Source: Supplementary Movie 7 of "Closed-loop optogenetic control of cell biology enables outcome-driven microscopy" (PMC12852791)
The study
The authors build a microscope that segments living cells as they are imaged and uses the measurement to adjust light given to optogenetic proteins. They test it on cell migration and on nucleocytoplasmic transport.

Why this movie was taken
It is a long test of the nucleus-intensity controller in one U2OS cell expressing NLS-mCherry-LEXY, a red fluorescent protein with a nuclear import signal and a nuclear export sequence that blue light uncages. Left: mCherry fluorescence in inverted grey (darker appears to mean more signal). Right: a plot drawn over time, with the requested nuclear intensity (setpoint, dashed; steps of about 10 min among 0.5, 0.8 and 0.2), measured nuclear intensity (purple, normalised) and blue-light irradiance (light blue, right axis). The whole cell is illuminated and a PID controller sets the irradiance. Images every 15 s for about 112 min; the printed clock appears to restart after each hour. Scale bar 10 µm.

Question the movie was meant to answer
How does the nuclear signal behave relative to the requested level, and does this change over repeated setpoints?

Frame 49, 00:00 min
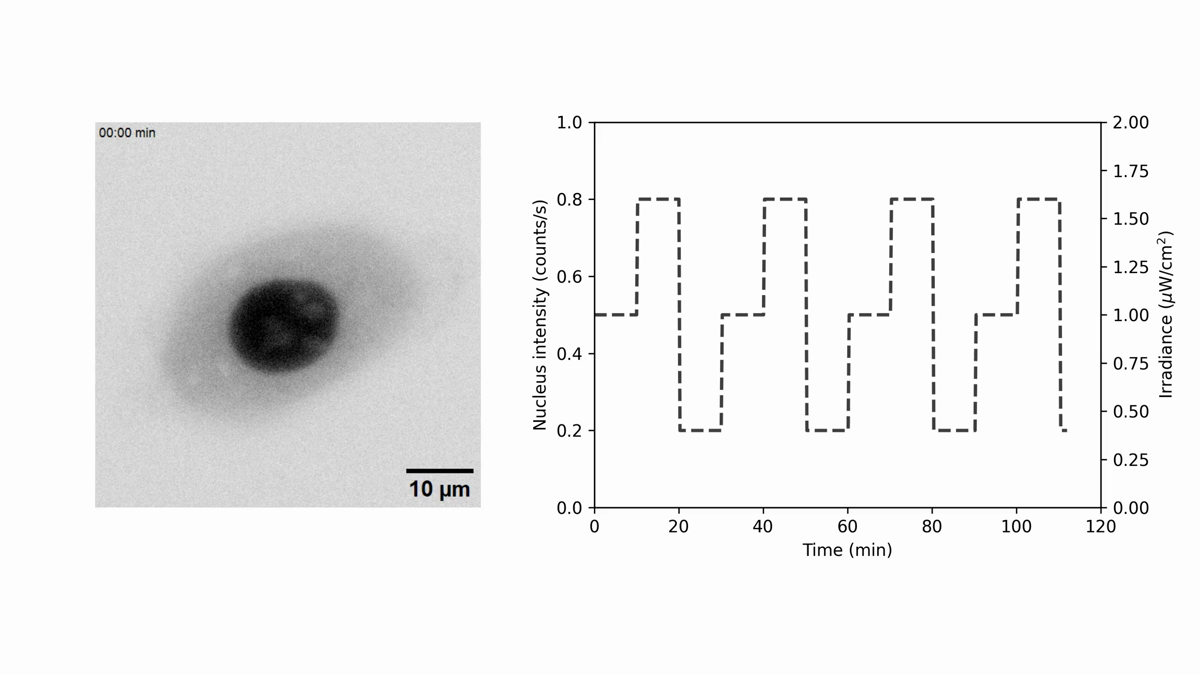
The reporter, NLS-mCherry-LEXY, is concentrated about threefold in this U2OS cell's nucleus, as expected when import dominates. The nucleus is filled with mCherry, while the surrounding cytoplasm carries about a third of that signal and outlines the spread cell. Because the cytoplasm is so much larger, and some nuclear glow blurs into it, a large share of the total signal lies outside the nucleus even now. The paler patches inside the nucleus are probably nucleoli, whose dense interior leaves less room for the soluble protein.

From other work, importins recognise the NLS and carry the protein through nuclear pores, and RanGTP releases it inside. In LEXY, blue light loosens a helix of the LOV2 domain and exposes an export sequence, which the exportin CRM1 binds to carry the protein out (PMC4748110). In darkness LOV2 reverts, with a time constant of about a minute in vitro (PMC3867380), the export signal is hidden and import refills the nucleus. Nuclear level is therefore a balance of two fluxes, and light directly strengthens only export. The controller can push protein out, but to raise the nuclear level it must dim the light and wait for import.

The experiment asks whether one cell can follow repeated requests for 0.5, 0.8 and 0.2, and keep doing so as bleaching or synthesis changes its mCherry pool. No measured intensity or irradiance is plotted yet, so this is the starting state, and the first request, 0.5, probably calls for export.

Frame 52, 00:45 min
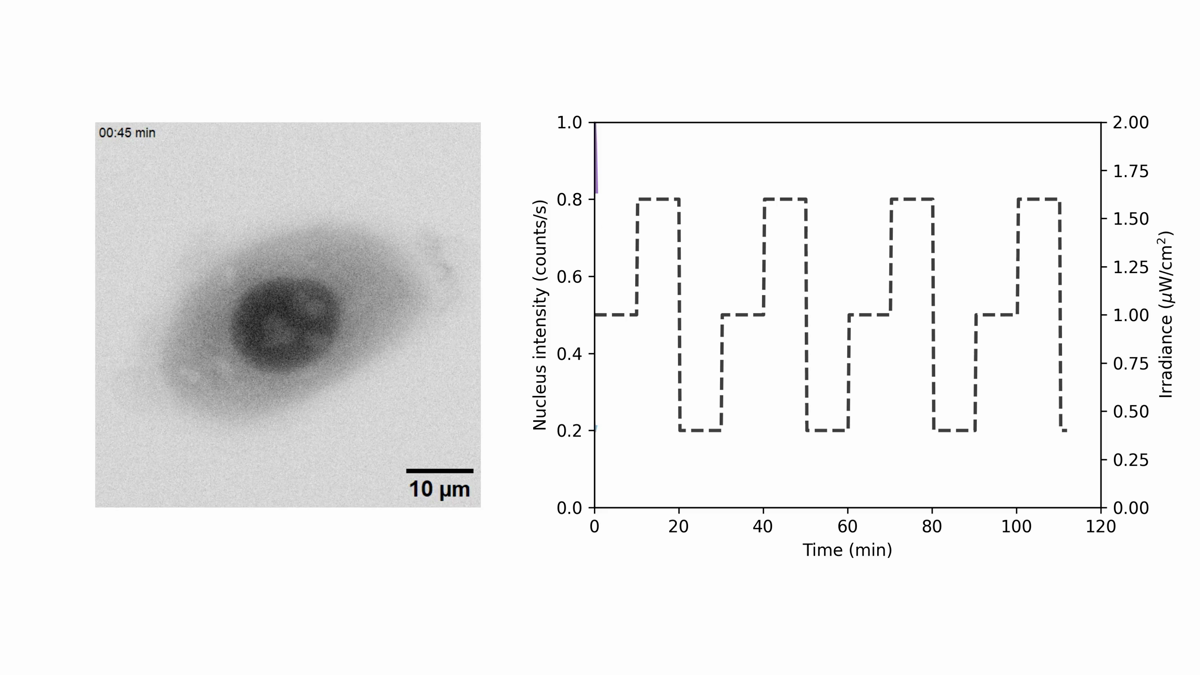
The cell has begun exporting the reporter, so the nucleus is emptying into the cytoplasm toward the first request of 0.5. In the image, the nucleus has lost a little over a fifth of its mCherry in 45 s while the cytoplasm beside it has gained nearly a fifth; the cell's summed signal is unchanged. Bleaching alone would not raise the cytoplasm, so the protein is being relocated. The nuclear outline hardly changes, which argues against dilution by swelling.

The loss is already about 5% after 15 s, then speeds up to about 14% by 30 s. Any delay for activating LOV2 and loading the exposed signal onto CRM1 is therefore only seconds. The plotted level, now near 0.8, seems to run one 15 s image behind the cell, which would make export look later than it is. The irradiance trace is still too short to read, so the light dose behind this export cannot be judged.

As reporter fills the cytoplasm, small pale spots stand out there, probably vesicles or other organelles that exclude it. The presumed nucleoli stay paler than the nucleoplasm, so the exported pool appears to come mostly from the freely diffusing nuclear protein.

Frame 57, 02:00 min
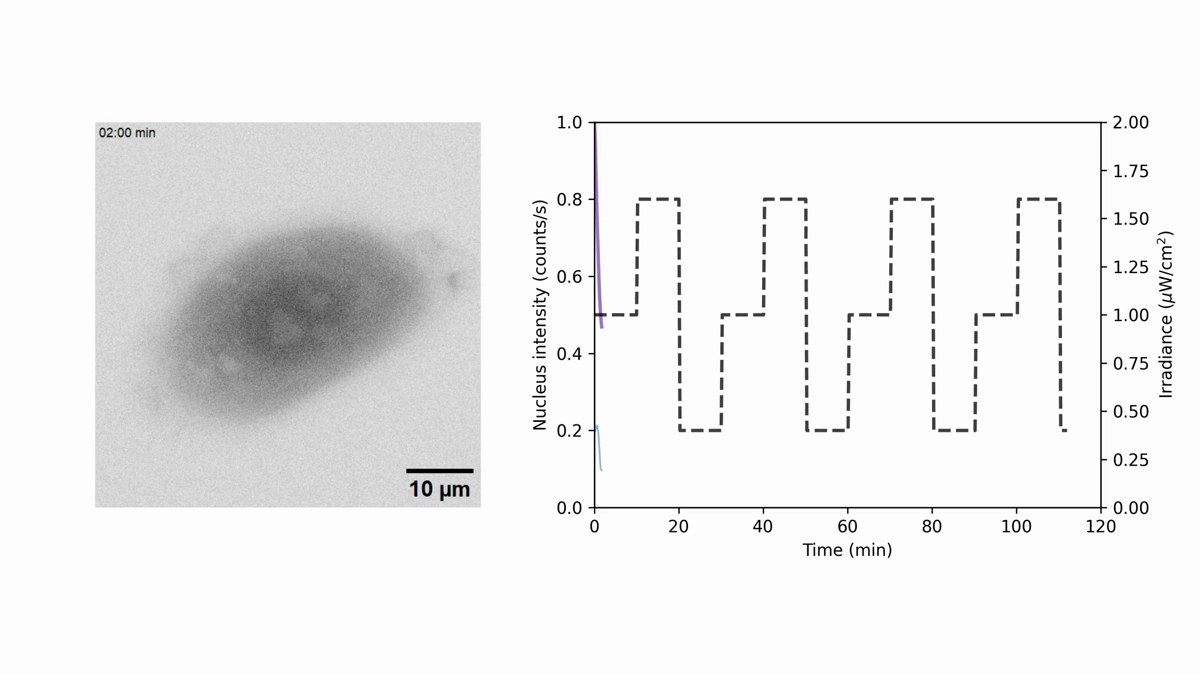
The cell keeps exporting the reporter and has carried its nuclear level slightly past the first request. Nuclear mCherry falls on the trace from about 0.8 to 0.5 by 1:45 and to roughly 0.46 now. The cytoplasm has gained so much signal that the nucleus barely stands out, which confirms relocation as the main process.

The light dose is now readable: irradiance started near 0.4 µW/cm² and fell to about 0.2 as the nucleus approached 0.5. Export slows over the same period, with the nuclear level dropping about 0.1 per 15 s at first but only 0.03 to 0.04 at the end. Dimmer light probably leaves fewer export signals exposed, while a smaller nuclear pool and a larger cytoplasmic pool available for import also shrink the net flux.

The nucleus has gone below 0.5 with the light still on at half its starting dose, so the undershoot is at least partly commanded export that has not yet been withdrawn. LOV2 domains that stay activated as the light dims could add to it. Recovery to 0.5 must come from import.

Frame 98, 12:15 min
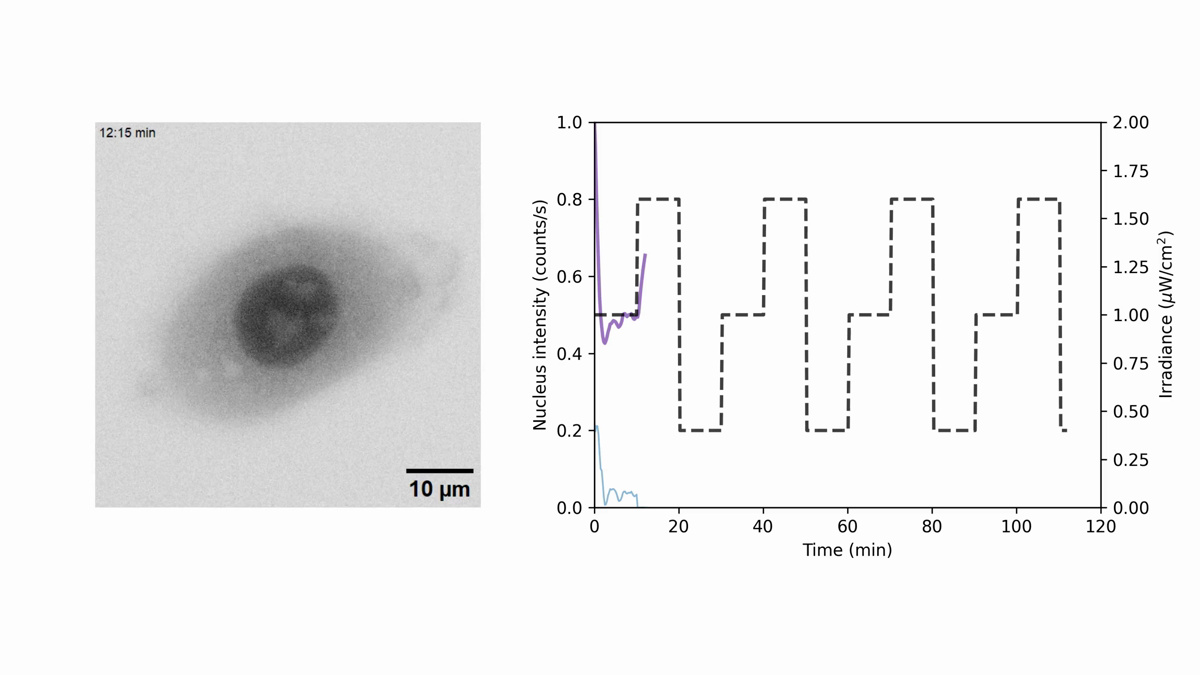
The cell has gone from holding its reporter at the first request to importing it toward the second. Nuclear mCherry sank further, to about 0.43 near 2:30, and stopped falling as irradiance dropped below about 0.1 µW/cm². Export therefore follows the light within roughly one 15 s image, so light withdrawn late explains much of the undershoot, with a smaller part left for LOV2 that stays active. Import then restored the nucleus to about 0.5 by roughly 7 to 8 min, after a small dip on the way.

The level held near 0.5 under only about 0.07 µW/cm², well below the initial 0.4. This plateau is probably a dynamic balance, with a small fraction of exposed export signals offsetting continuous import.

At 10 min the request rose to 0.8 and the light went off. Within about half a minute the nucleus was filling, and it has since reached about 0.65 while the cytoplasm paled and the cell's total signal stayed steady, so the gain is return of existing protein rather than new synthesis. The rise, roughly 0.08 per minute, is several-fold slower than the first export, probably limited mainly by import capacity, with a brief contribution from LOV2 dark reversion. The controller can hasten neither.

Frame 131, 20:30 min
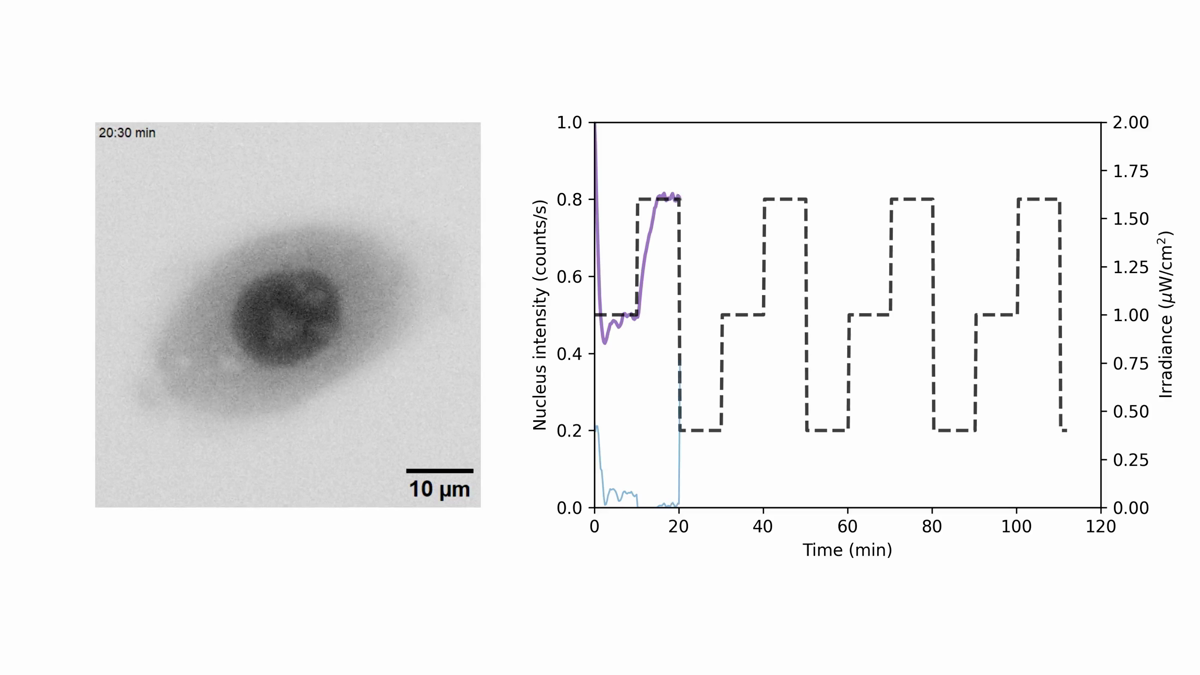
The cell finished refilling its nucleus, held the second request, and is now exporting again. In the dark, import brought nuclear mCherry from 0.65 to 0.8 by about 15 min. The rise slowed to roughly 0.05 per minute, probably because the cytoplasmic pool available to importins shrank as the cytoplasm paled.

The nucleus then held at 0.80 to 0.82 under only about 0.02 µW/cm² or less, against about 0.07 at 0.5. That fits the two-flux balance: a higher nuclear level needs less export. Overshoot was tiny, probably because import had already slowed near the target and little light was needed to check it. The dark starting level of 1.0 shows that import alone can fill the nucleus beyond 0.8, but that reserve would narrow if the fluorescent pool shrinks.

At 20 min the request fell to 0.2 and irradiance jumped well above the initial 0.4. The plotted level has barely moved because it trails the image by one step. In the image the nucleus has already lost nearly a tenth of its signal and the cytoplasm has gained, so export is under way within about 15 s of the brighter light.

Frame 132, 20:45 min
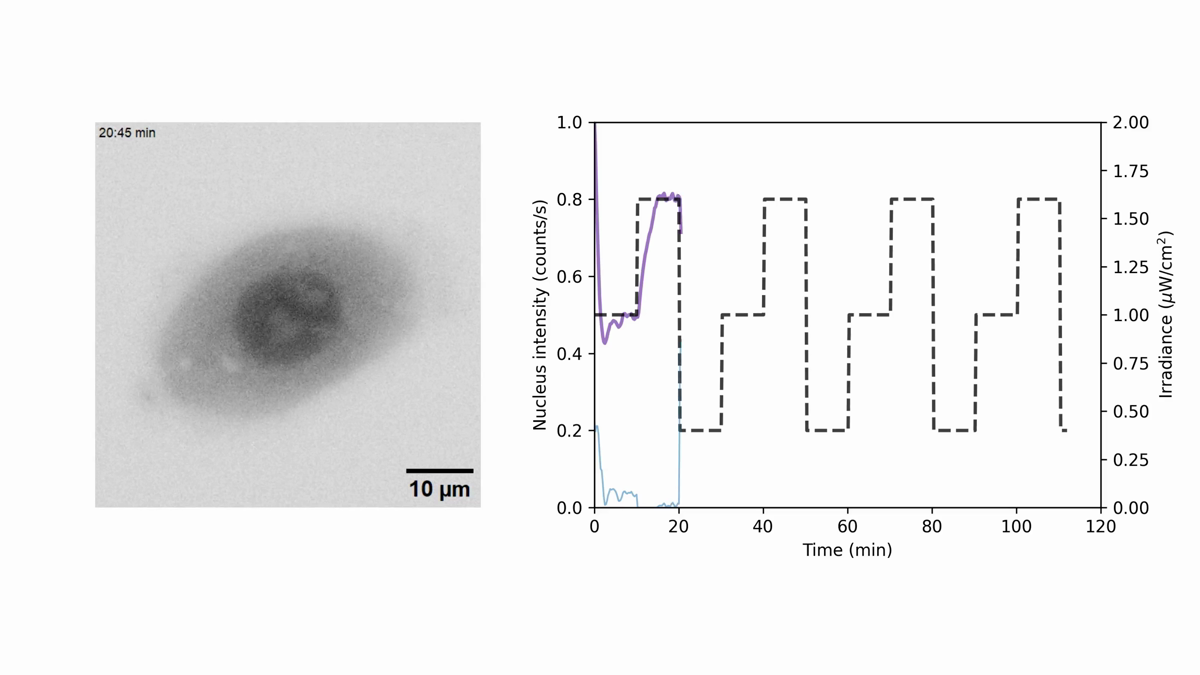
The cell is now clearly exporting the reporter again, driven by the stronger light that followed the request for 0.2. The trace has fallen from about 0.8 to just above 0.7, and the image, one step ahead, already shows the nucleus near 0.57. The cytoplasm has darkened around it, so protein is again being moved out rather than simply bleached. A nucleus refilled by import still responds promptly to light.

The newest 15 s step, about 0.15 in the image, is larger than any in the first export, whose steps reached about 0.12. Irradiance is now roughly twice as high (its peak partly overlaps the setpoint line), so brighter light probably exposes more export signals. The gain in speed is less than the gain in light, which may reflect LOV2 activation, CRM1 loading or pore transport, but one interval cannot establish that.

The pale cytoplasmic spots stand out again as the reporter fills the space around them, consistent with organelles that exclude it.

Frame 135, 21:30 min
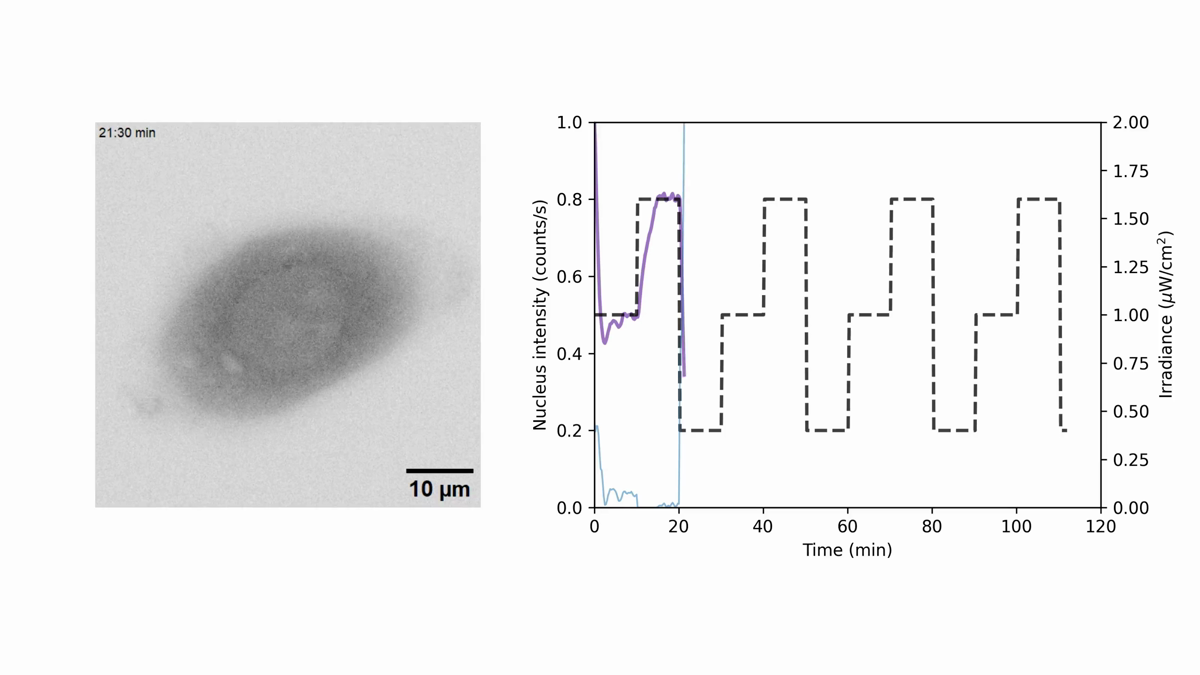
The cell has now emptied its nucleus to the point of equal signal and just past it, so the reporter is being pumped out rather than just levelling by diffusion. Nuclear mCherry falls on the trace from about 0.71 to 0.57, 0.45 and 0.34 in successive 15 s steps, one image behind the cell. In the images, the nucleus blends into the cytoplasm at a true level of about 0.35 and is the slightly paler compartment now, near 0.28. Movement against the gradient fits CRM1 export powered by RanGTP, outpacing import.

These steps of 0.11 to 0.14 rival or exceed the fastest of the first export. Stronger light probably exposes more export signals. Irradiance has now climbed to the top of the plotted range, about 2 µW/cm² or more, while export slows slightly, probably as the nuclear pool available to CRM1 shrinks.

The nucleus still carries nearly half of its starting mCherry signal, although the plot reads about a third. The plotted zero is therefore not an empty nucleus, and out-of-focus cytoplasm above and below the nucleus probably supplies part of what remains.

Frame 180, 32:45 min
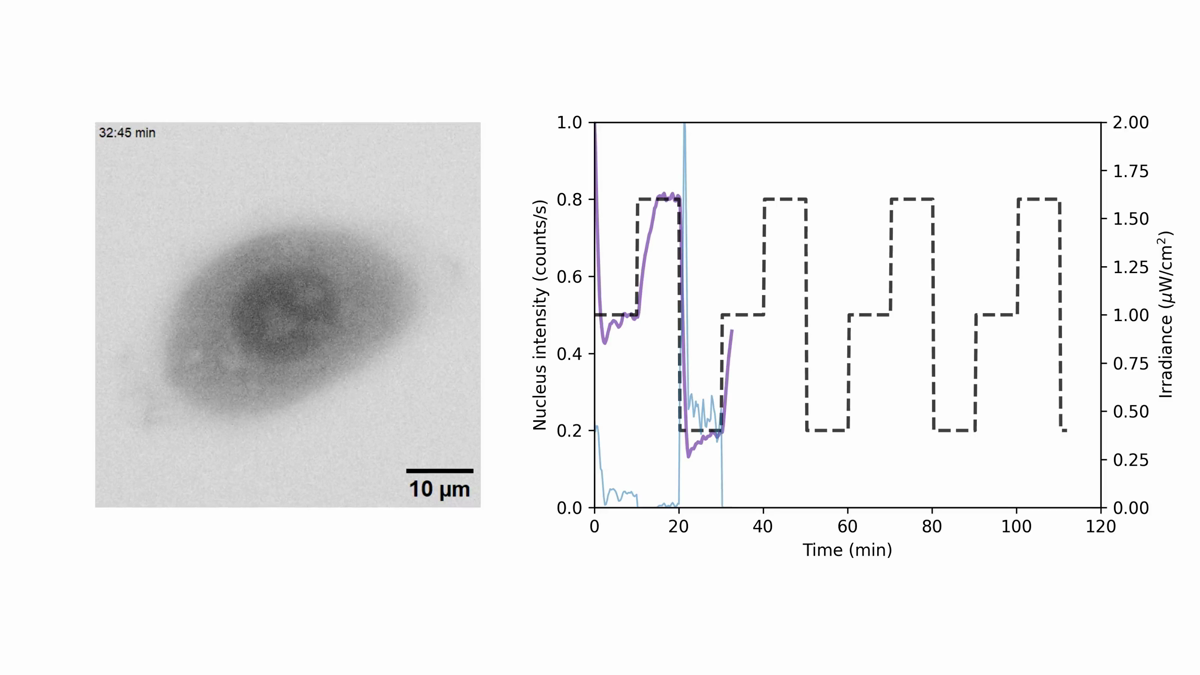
The cell pumped its reporter out beyond the 0.2 request, held the nucleus depleted, and is now importing toward 0.5. Nuclear mCherry bottomed near 0.13 at about 22 to 23 min, when the nucleus still showed about a third of its starting signal, so these plotted levels are not fractions of an empty-to-full nucleus. Irradiance was still well above 1 µW/cm² as the level crossed 0.2, and the fall ended as it dropped to about 0.5. The undershoot therefore fits light withdrawn too late, with activated LOV2 probably adding a little.

The nucleus then crept up to 0.2 by about 29 to 30 min under a fluctuating 0.4 to 0.6 µW/cm², far more light than the 0.5 plateau needed. Continued export was probably offsetting most of the import from a full cytoplasm.

The light went off at 30 min and the nucleus began to fill within about half a minute. Import raised it to about 0.46, roughly 0.1 per minute on average, while the cytoplasm paled. This is slightly faster than the earlier refill, perhaps because importins had more cytoplasmic cargo. The presumed nucleoli, faint in the emptied nucleus, stand out again as reporter fills the nucleoplasm around them.

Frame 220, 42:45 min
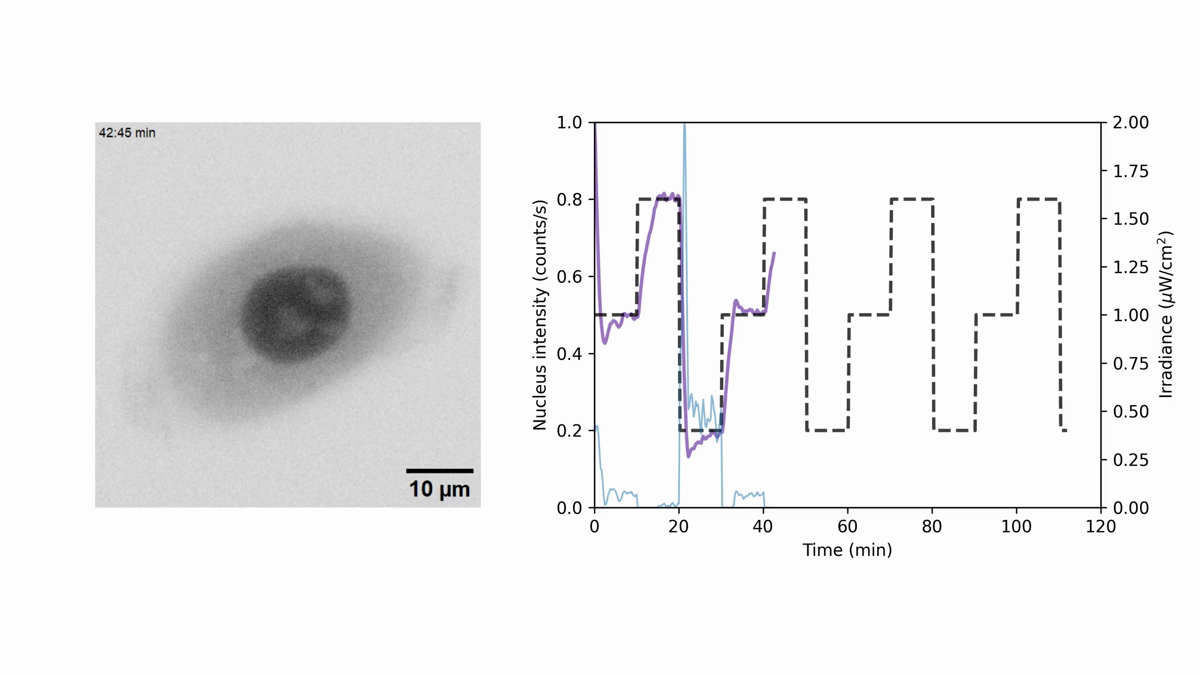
The cell settled at the second 0.5 request and is now importing its reporter toward 0.8. Import carried nuclear mCherry to about 0.54 near 33 to 34 min before returning light brought it back to 0.50 to 0.52. This small overshoot mirrors the first cycle's undershoot: import probably continues until enough LOV2 is activated for export to catch up.

The plateau needed about 0.07 µW/cm², much as before, although the nucleus approached from depletion this time rather than from a full state. That supports a balance of two fluxes set by light, with little lasting effect of the strong pulse on transport and no large loss of fluorescent reporter so far.

Since the light went off at 40 min, the nucleus has reached about 0.66 while the cytoplasm has paled, again showing relocation. Averaged from the request, the gain is roughly 0.06 per minute, similar to or slightly slower than the first climb; a slightly smaller pool is possible but not established.

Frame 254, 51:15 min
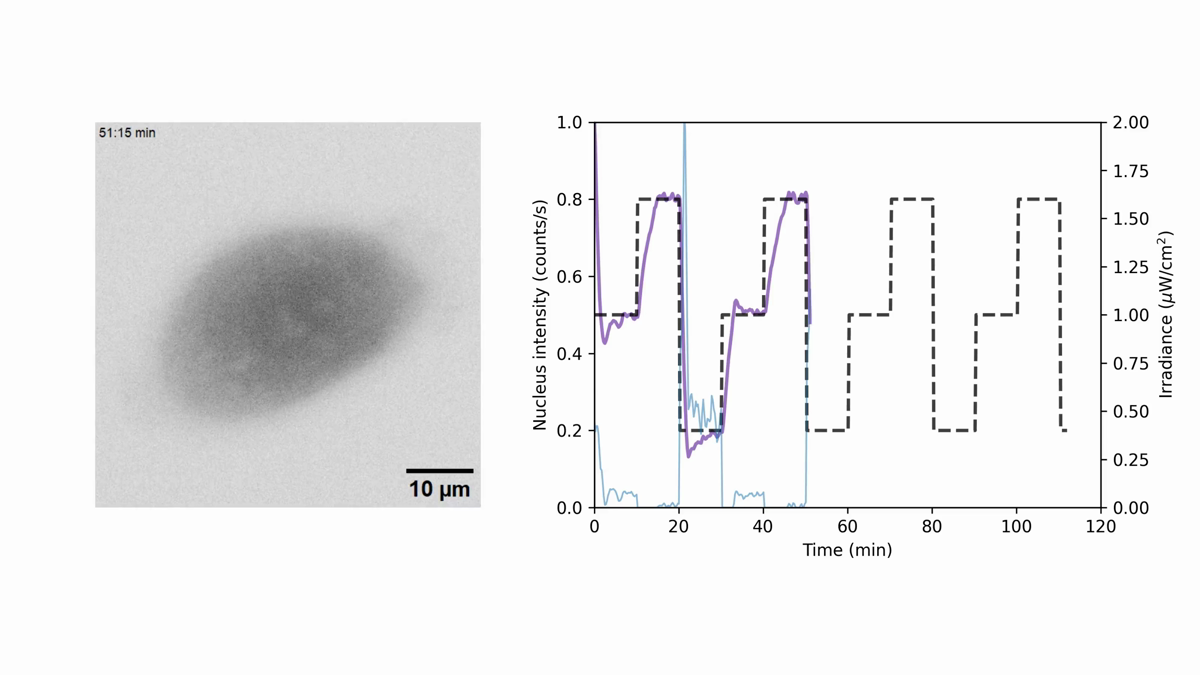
The cell has completed its second refill, held 0.8, and switched back to rapid export. In the dark, import raised nuclear mCherry from 0.66 to about 0.75 by 44:15 and to 0.8 near 45:30, slowing toward the end as in the first climb. That is at most slightly later, relative to the request, than the first time. The nucleus then held at 0.80 to 0.82 with almost no light. The brief, dim pulses of about 0.02 µW/cm² or less show that import could still overshoot 0.8, so bleaching has not yet taken away the reserve above that request. The cytoplasm is nevertheless about 5% fainter than at the first 0.8 hold, an early hint of a slightly smaller pool.

At 50 min the request fell to 0.2 and strong light returned, although the setpoint line partly hides its size. By 51:15 the trace had dropped to about 0.48, with the cell itself a step lower, and the nucleus had blended into a fuller cytoplasm. At the same point in the first cycle the trace was near 0.45, so CRM1-driven export is nearly as fast as before, with no clear sign of transport fatigue. The request for 0.2 is not yet met.

